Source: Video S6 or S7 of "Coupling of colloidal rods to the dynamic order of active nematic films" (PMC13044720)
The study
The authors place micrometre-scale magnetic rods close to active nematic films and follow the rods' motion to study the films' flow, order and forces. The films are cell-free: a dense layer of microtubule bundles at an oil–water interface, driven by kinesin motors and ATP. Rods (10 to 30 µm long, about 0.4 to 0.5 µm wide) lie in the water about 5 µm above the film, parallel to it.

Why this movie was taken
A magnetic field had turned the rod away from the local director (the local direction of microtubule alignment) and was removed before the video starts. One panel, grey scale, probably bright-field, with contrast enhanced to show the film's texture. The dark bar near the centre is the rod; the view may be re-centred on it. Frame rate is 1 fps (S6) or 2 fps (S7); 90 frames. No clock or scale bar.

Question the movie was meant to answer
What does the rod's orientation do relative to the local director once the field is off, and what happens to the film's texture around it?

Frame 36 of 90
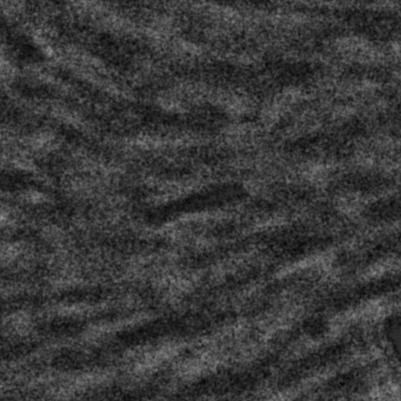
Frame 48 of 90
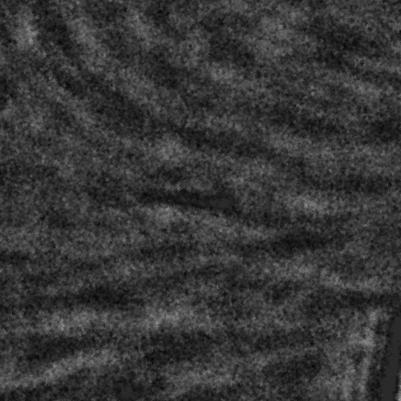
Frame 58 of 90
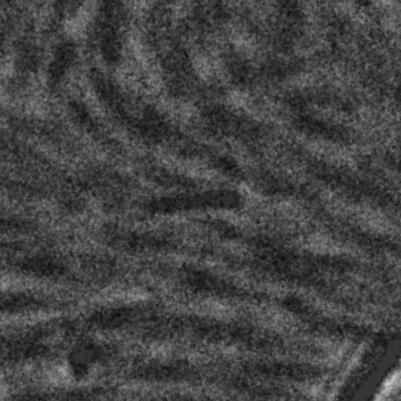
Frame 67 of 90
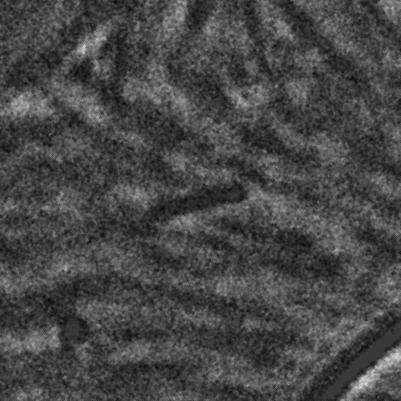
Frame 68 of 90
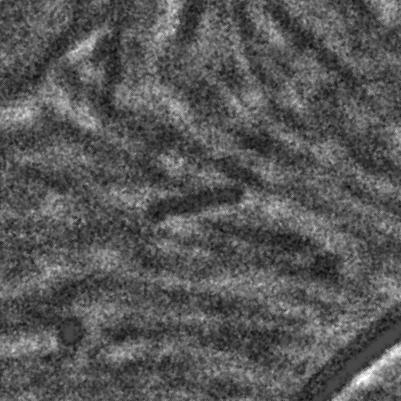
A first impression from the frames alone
A second rod-like body turns with the bundles but stays roughly perpendicular to them. Seen: the body turns in one sense from steeply descending (about frame 39), through vertical (46-48), to about 45° above level (67-77), some 70° or more. Over the same time the nearby bundles turn the same way, from rising through level to descending. By eye the body-to-bundle angle stays roughly 75-95° in frames 39, 48, 58 and 67-72. The tracked rod leaves a comparable angle within about ten frames. Inference: the body may be anchored perpendicular to bundles it touches, or be carried by film rotation with no aligning torque because it lies higher, is heavier, or is shaped differently. Either way it is an in-view counterexample to simple alignment and a possible natural control for carriage alone. It is much wider and has stronger edge fringes than the tracked rod, so it may be at another height or a different kind of object. Only part of it is in view until about frame 72.

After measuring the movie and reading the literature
Second rod starts crosswise but does not stay so
In this one movie, one large rod-like object at the edge of the view enters crosswise to the filament bundles beside it and turns with them, but its angle to those bundles falls from about 84 to about 50 degrees; why it does so could not be settled.

The first reader saw a second rod-like body turning with the bundles while staying roughly perpendicular to them. This is 1 body in 1 movie.

Two limits come first. The director directly under the body cannot be measured: the same one-sided strips, tried on the tracked rod, differ from Fig. 6a by up to about 50 degrees. And my strain-based prediction has no valid positive control and misses the body's time course.

Within those limits the body and its turning are real. It enters near frame 36 and leaves after frame 80. Its angle falls from about 111 to 41 degrees between frames 39 and 67, then reverses to about 59. The flank bundles also turn one way and then back. The angle between body and flank bundles is 84 degrees at frames 38-42, 66-69 at frames 47-66 and 51 at frames 77-80; the fall is 31-39 degrees across four overlapping strips, with a lowest 95% bound of 25. So "75-95 degrees" holds in 1 of 7 windows. Nearly half of the drop falls across frames 43-46, which could not be measured.

Carriage explains part of the turn. Over frames 39-66 the film beside the body rotates -33 to -41 degrees against the body's -69. Over frames 58-79 film rotation alone fits. Rotation plus strain matches the net turn over frames 39-79 (-46 to -57 against -54), but only because it is too small early and too large late.

The source paper has the mechanism: extensional torque vanishes at 90 degrees, and its rates are of the order needed. An ordinary slow relaxation of a second magnetic rod or rod chain is my best reading, at about 50%. It is inferred. Debris, carriage alone, and anchoring to unseen bundles beneath remain possible. Identity is also open: a tracked rod in s009 looks the same, but about 36 micrometres or more is visible here, above the stated 10-30.

No figure of this experiment (5-8), text or supplement that I read mentions this body. In 3 of 3 other relaxation movies opened, the tracked rod nears the director. The nearest paper opened is the source itself; what is new is one bystander.

By-product, by eye: this looks like the Fig. 5 video.

What is shown is that the body does not stay perpendicular to the bundles seen beside it. The cause is untested, and interest is low.

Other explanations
1. Non-magnetic debris or fibre moved by the same flow (20%). For: longer than the stated rods; dark debris is present in s009. Against: looks like the s009 tracked rod. The motion cannot tell it from the best explanation.
2. Carried by film rotation with no aligning torque (12%). For: rotation alone fits 2 of 4 windows (f58-79). Against: it misses 28-36 deg in f39-66; but the flow there is measured only on one flank.
3. Perpendicular anchoring to bundles it touches (8%). Against: fall of 31-39 deg relative to flank bundles, and no obvious director distortion in the overlay. Not excluded for bundles directly under it, which cannot be seen.
4. Residual field or rod-rod interaction (about 5%). Not testable here.
5. Fixed dirt or a rotating view (<1%). Against: it turns ~70 deg and reverses while the tracked rod turns differently.
The remaining ~5% is unassigned.

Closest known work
Nearest: PMC13044720 (opened; source paper). Same film and setup; misaligned rods turn to the director by hydrodynamic torque. What is left as new is only one unreported bystander body, larger than the stated rods, still ~50 deg from its flank bundles when it leaves view.
PMC11424714 (opened, passages): theory of a disk rotating in a weakly nematic film; no active flow, no rod.
PMC6331558 and PMC6420569 (not opened, abstract openings in search results): colloids perpendicular to the director in passive nematics; embedded and elastic.
Eight searches brought up no closer paper; the search covers open titles and abstracts only.

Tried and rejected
Wide-disc directors: contaminated and incoherent in f59-66. First tracked-rod segmentation: failed, so its tracked-rod output is discarded; a line-template fit replaced it. 40-70 px strip: unstable. One-sided strips as a measure of the director under a rod: failed the control by up to ~50 deg, so they are used only for the flank bundles that the first reader described. My earlier wording that anchoring is ruled out is withdrawn. The s010 mark is not counted.

